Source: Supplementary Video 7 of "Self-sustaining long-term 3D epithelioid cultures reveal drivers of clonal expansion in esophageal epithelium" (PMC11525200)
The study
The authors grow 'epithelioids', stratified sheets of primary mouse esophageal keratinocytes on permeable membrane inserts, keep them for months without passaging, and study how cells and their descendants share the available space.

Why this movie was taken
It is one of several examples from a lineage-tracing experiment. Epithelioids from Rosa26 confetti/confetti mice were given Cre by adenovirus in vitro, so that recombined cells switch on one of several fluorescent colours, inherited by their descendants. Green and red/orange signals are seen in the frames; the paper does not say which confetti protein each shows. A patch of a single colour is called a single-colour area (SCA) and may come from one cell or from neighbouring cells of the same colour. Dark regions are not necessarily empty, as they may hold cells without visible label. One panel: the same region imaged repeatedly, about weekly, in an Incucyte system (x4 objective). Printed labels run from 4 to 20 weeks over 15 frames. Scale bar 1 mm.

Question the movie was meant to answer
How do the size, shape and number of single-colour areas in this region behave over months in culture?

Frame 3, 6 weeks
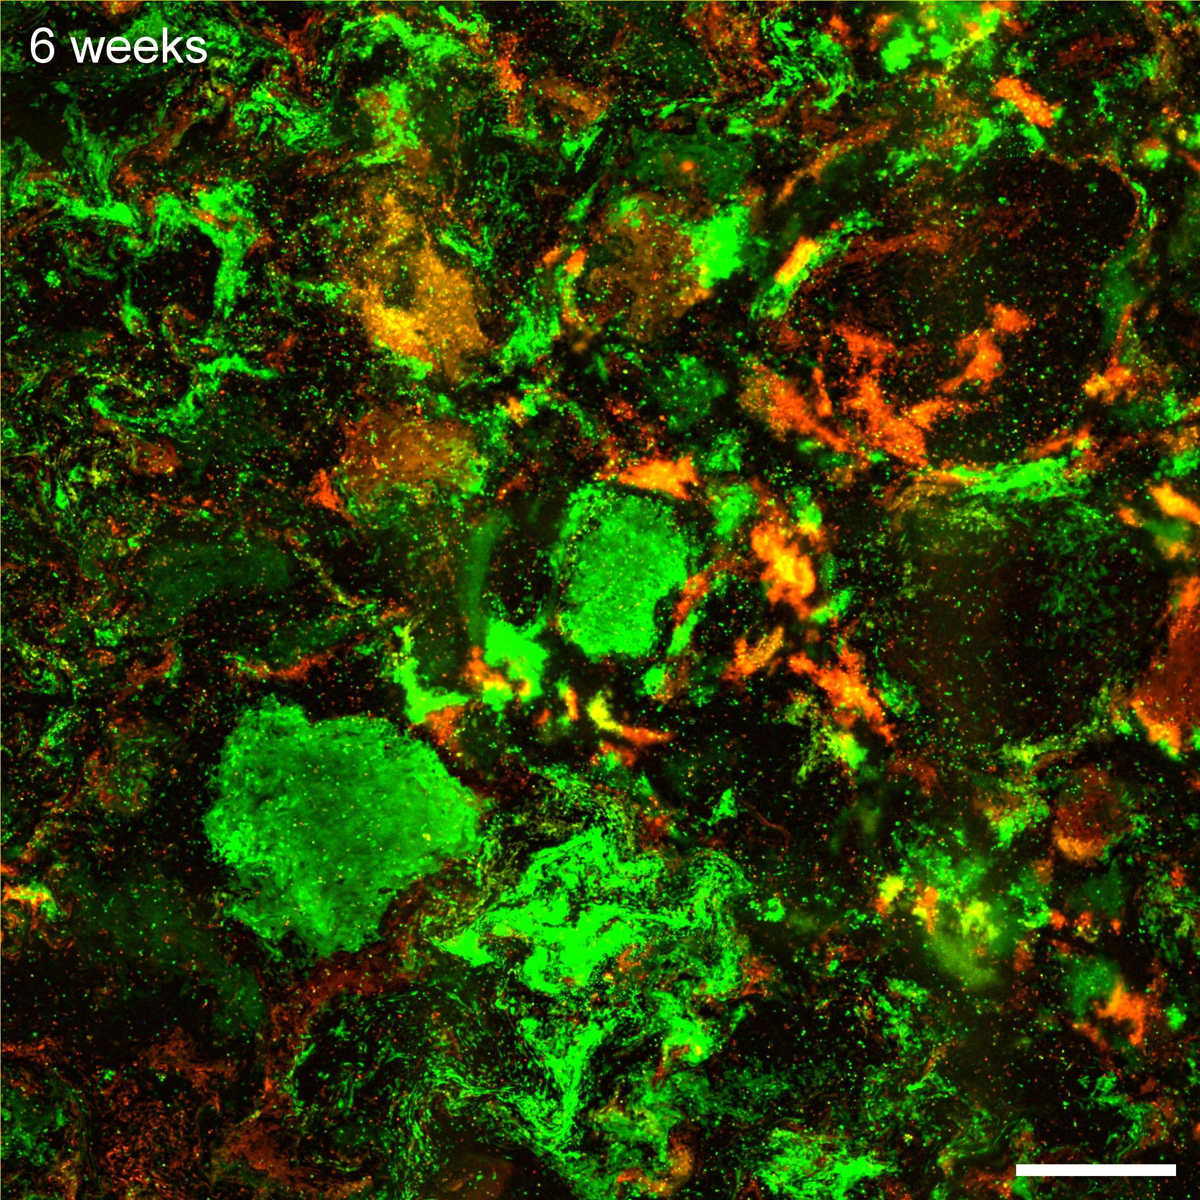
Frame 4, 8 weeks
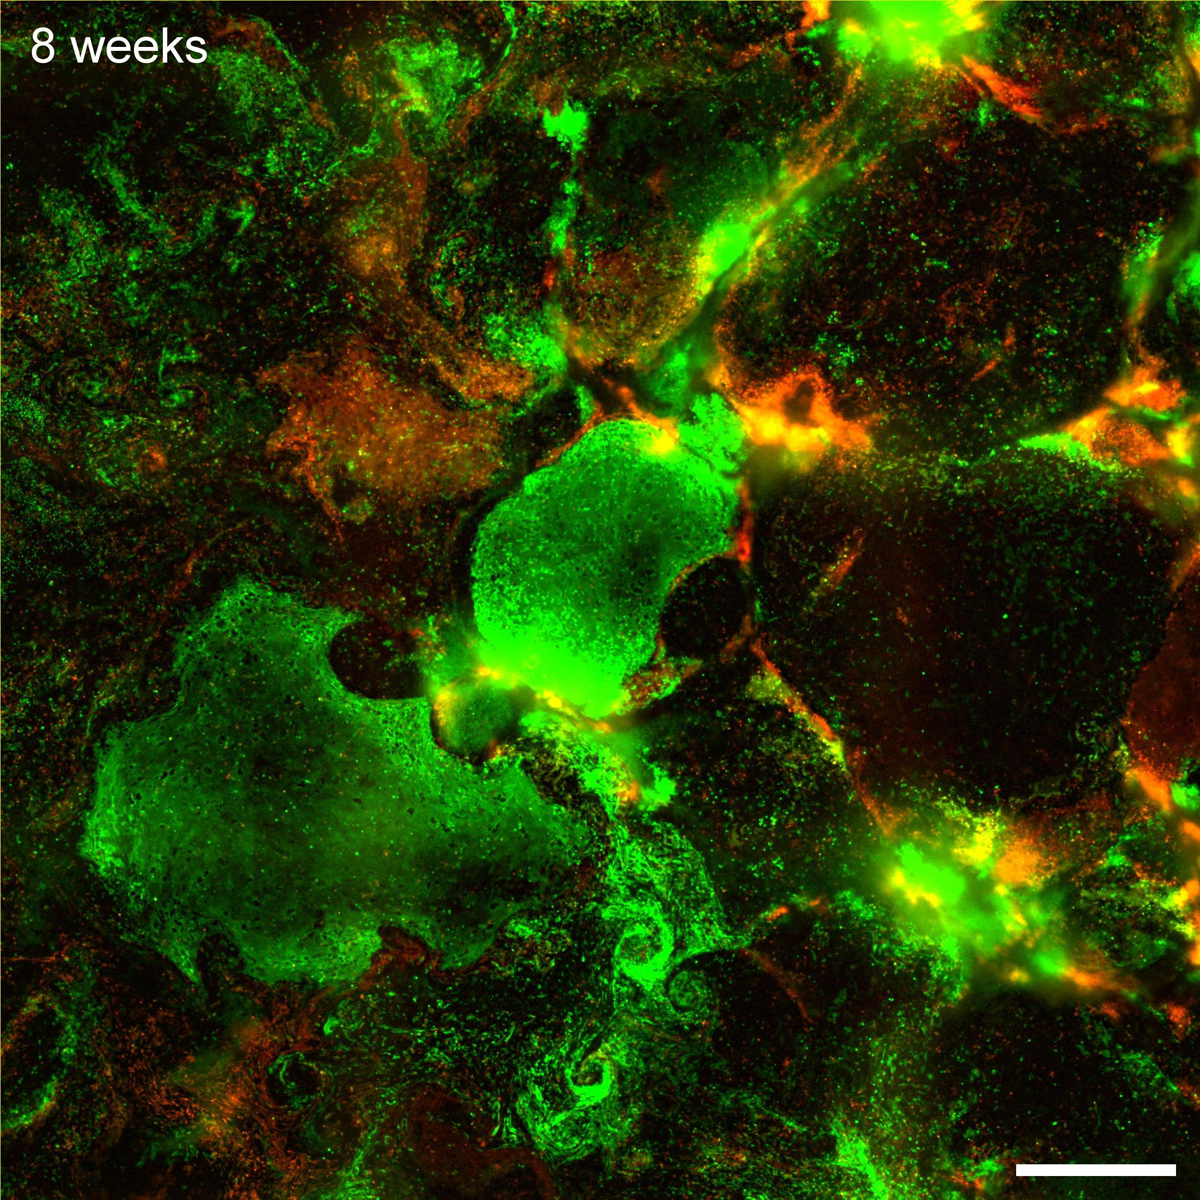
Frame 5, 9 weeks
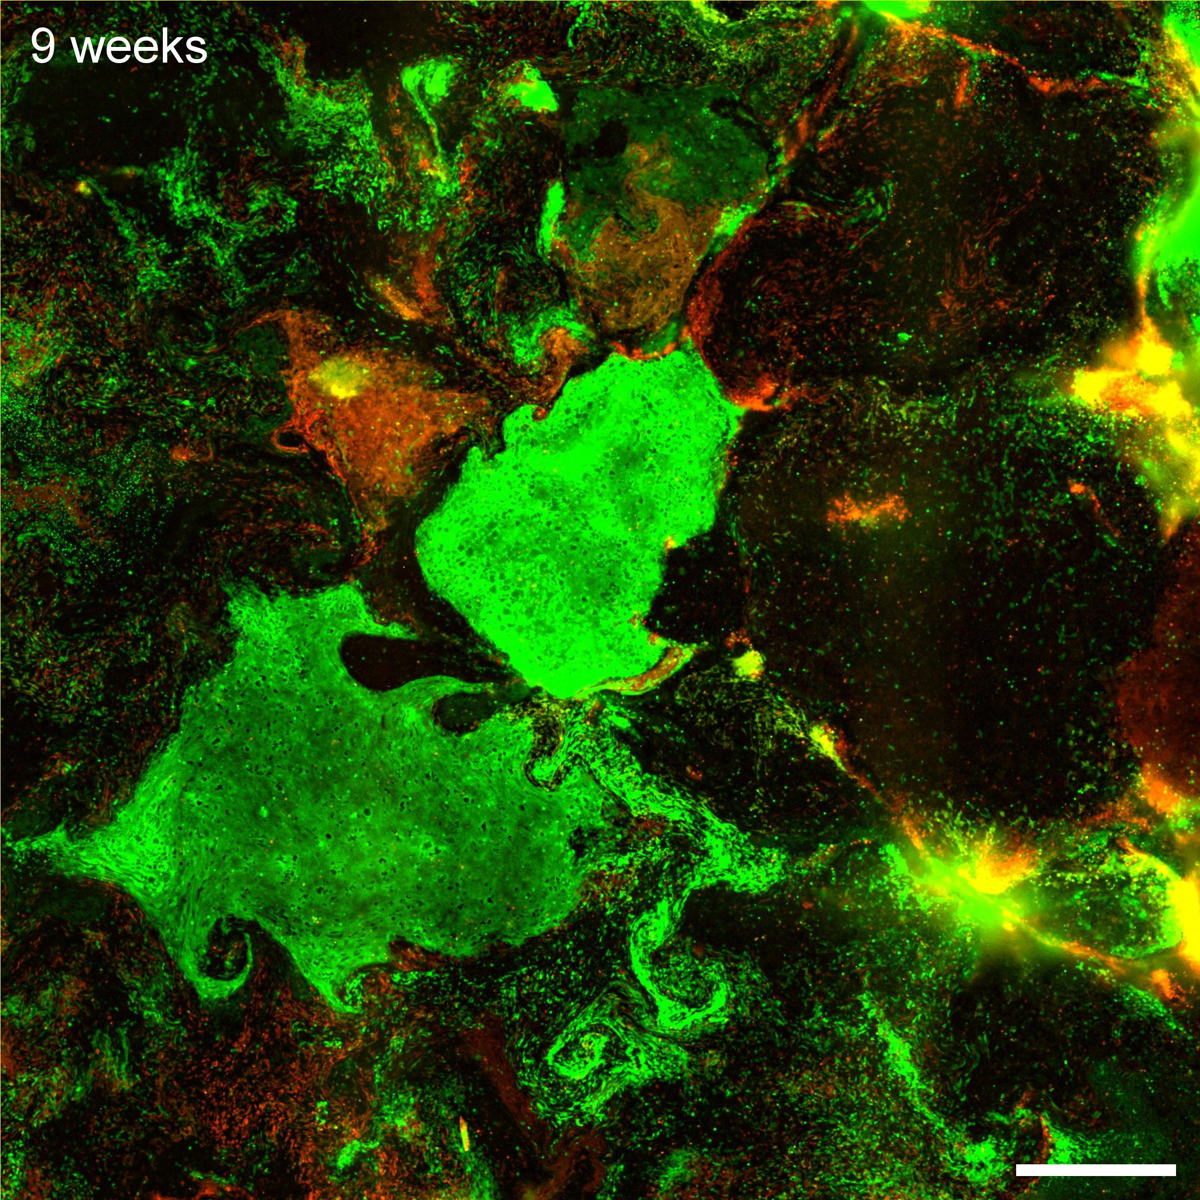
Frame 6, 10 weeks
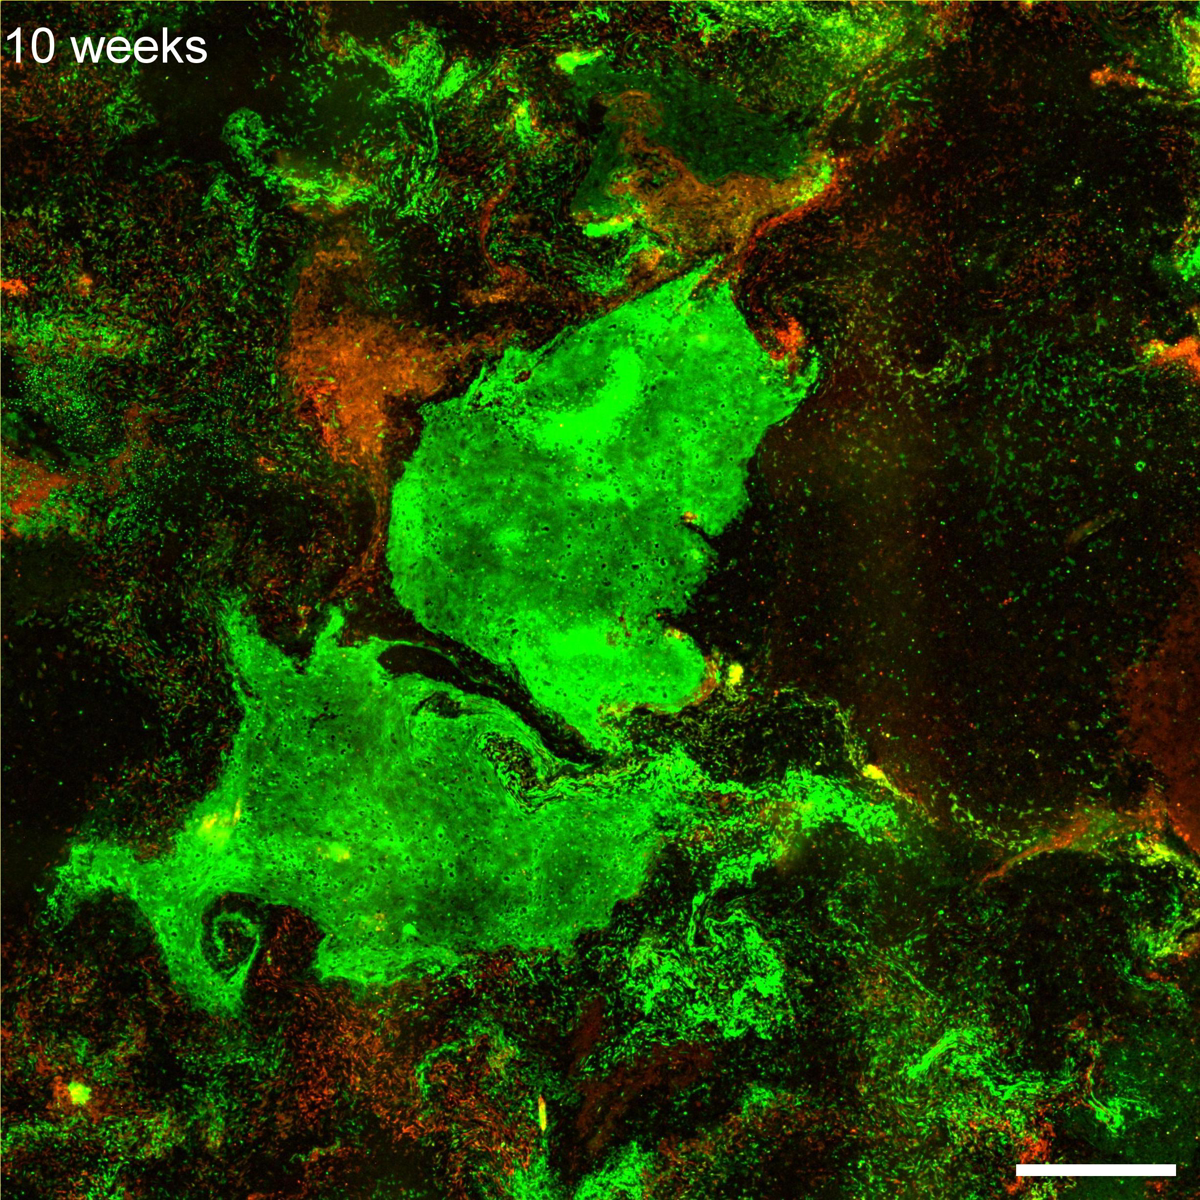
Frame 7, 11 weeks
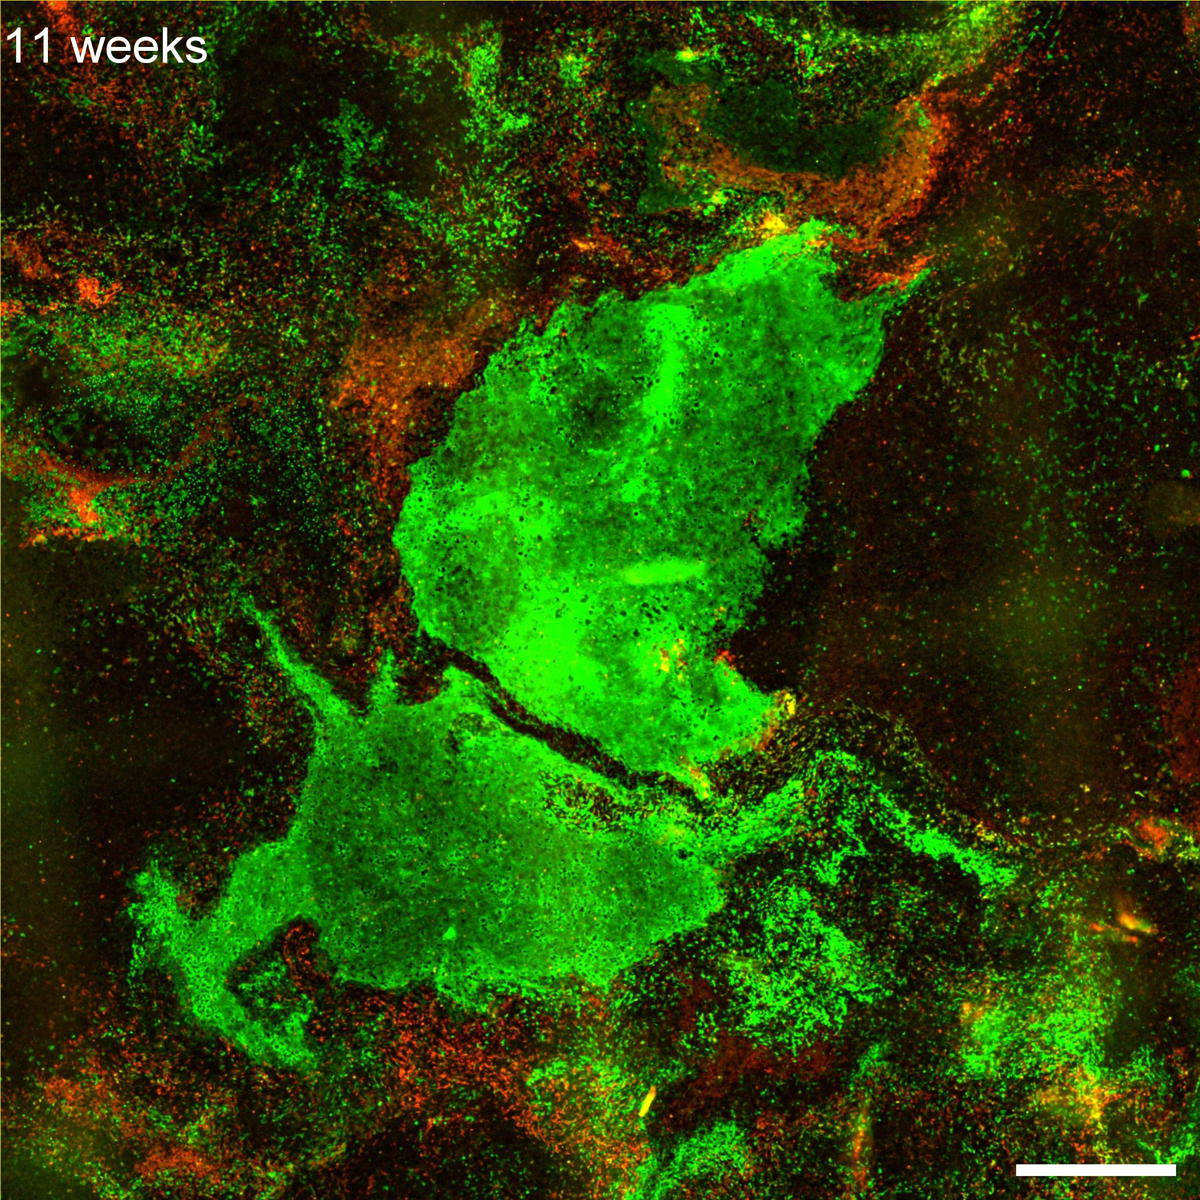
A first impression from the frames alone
A transient foam-like network of thick ridges, with a star-shaped vertex, forms and then disappears. Frames: at 8 weeks nearly straight, bright seams with out-of-focus swellings at their meeting points divide large dark domains. At 9 weeks one vertex has rays extending from it. By 10 weeks most bright ridges on the far side have gone, leaving thin streaks. Notes treat this as piling and shedding, but not its network geometry or the near-synchronous loss at several sites. Inference: growing domains may put the tissue under compression until junctions buckle upward and are extruded, removing squeezed lineages in batches rather than cell by cell. Medium changes or handling could instead have dislodged them.

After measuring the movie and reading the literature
Bright borders between cell patches appear, then vanish
In one long-term sheet of mouse gullet cells, bright, blurred and possibly raised ridges appeared between enlarging dark patches and disappeared within a week of each other in batches, but whether they were squeezed up and shed was not tested.

The tests that would decide this finding are missing. There is no z-stack, no look at shed material, no medium-change record and no tension mapping, and all ridges come from one insert. The observation can be confirmed; its mechanical explanation cannot.

Seen: between weeks 6 and 8, green and red patches become organised into bright seams between dark domains, with blurred two-colour swellings at meeting points. In Video 7 the area bright in both channels is about 1.8 mm2 at weeks 8 and 9 and 0.16 mm2 at week 10, although it was already 1.13 mm2 at week 4, so the measure is not specific to ridges.

Video 9 is a neighbouring field of the same insert, and Video 8 a crop of Video 7. The mosaic adds a C-shaped ridge of over 3 mm2. All 9 chosen sites collapsed, three in each of three successive intervals. The loss is therefore batch-like but not simultaneous.

Raised? All 10 usable ridge edges were at least 90 um wide, against 2 of 12 flat edges. Two other blur tests were weaker: automatic halos overlapped in 3 of 9 flat controls, and fine contrast did not discriminate. Height is likely but inferred.

Gathered by growing domains? Both dark domains measured grew, one from 0.48 to 1.23 mm radius between weeks 4 and 9. Against this, labelled cover in the Video 9 subfield did not fall from week 6 to 8. Compression with buckling and ordinary migratory pile-up cannot be separated.

Shed? Both channels fell from the last bright week at 9 of 9 sites, but compared with week 6 only 4 of 9 ended lower in both channels, 2 were mixed and 3 ended higher. Subfield cover fell from 0.40 to 0.14 by week 13 and rose to 0.25 at week 14. Detachment is the likelier route, with flattening or gradual shedding a real rival. Twice-weekly medium changes could be the trigger; staggered timing excludes only a single event.

The paper shows these ridges in Extended Data Fig. 4d without comment, and the passages read describe drift and shedding, not ridges. The nearest opened work is squeezing at tri-tissue junctions in colliding monolayers (PMC9276766), then corralling and compression in stem-cell cultures (PMC8443275). What remains new is a description in one insert. The one other insert identified, Video 6, imaged every four weeks, lacks comparable ridges.

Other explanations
1. Pile-up by migration and stratification without compression, about 50% as the way ridges rise. Swirls and streaks show collective flow. Not separable from buckling.
2. Handling or medium flow as the trigger of loss, about 45%, compatible with detachment. Medium refreshed twice weekly. Three batches (3, 3 and 3 of 9 sites) exclude one single event, not several.
3. Flattening or spreading back, or cells differentiating and being shed singly, about 25% as main route of loss. For: 3 of 9 sites kept more label than at week 6 and 2 were mixed. Against: 4 of 9 ended lower in both channels; neighbouring cells may also have moved in.
4. Loose debris or sheets lying on the culture, about 12%. For: bright material overlies neighbours and can vanish. Against: it develops from patches seen at week 6 and follows domain borders.
5. Focus, glow or display artefact, about 10%. For: glow can widen bright edges (flat edges of 94 and 138 um), fine-contrast test failed, 3 of 9 automatic flat halos overlap. Against: blur is local, same sites recur in successive weeks.

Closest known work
Nearest, PMC9276766 (opened in passages): colliding MDCK monolayers move by density/pressure gradients, and tissue at tri-tissue junctions is squeezed into narrow in-plane streams. Same: domains meeting at borders and junctions. Differs: monolayers, 2-3 days; passages read report no raised ridges or their loss.
PMC8443275 (opened in passages): fast-growing hPSC variants corral and compress wild-type cells, which die and are extruded. Differs: cell scale, days, genetic difference known.
PMC8510697 (not opened, search result): crowding responses in simulated squamous clones. PMC3863975 (not opened, search result): theory of a growing cell layer buckling.
Source PMC11525200 (opened in passages): shows but does not describe the ridges.
Left as new: only the description, in one insert of stratified epithelium, of millimetre-scale two-colour ridges lasting about one to three weekly images and going in three batches. The mechanism is not new evidence.

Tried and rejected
Correction to my first version: it quoted Star and ArcE as evidence that label fell below the pre-ridge value; across all nine sites this holds in both channels for 4, is mixed for 2 and is reversed for 3.
Fine-contrast focus test: ridge halos 0.15-0.36, in-focus areas 0.15-0.40, no separation. Automatic halo distance: 3 of 9 flat controls as wide as ridges. Hand-placed profiles then used; one ridge profile failed and was excluded. Red SCA area unstable (0.93, 2.22, 1.29, 4.42 mm2 at weeks 8-11), not used. Domain radii from week 10 not used: 27-46% of rays open; the upper domain then reads 0.66 mm at week 11. Videos 10 and 11 gave no distinct registration peak. First registration script failed. Single synchronous loss rejected by timing.

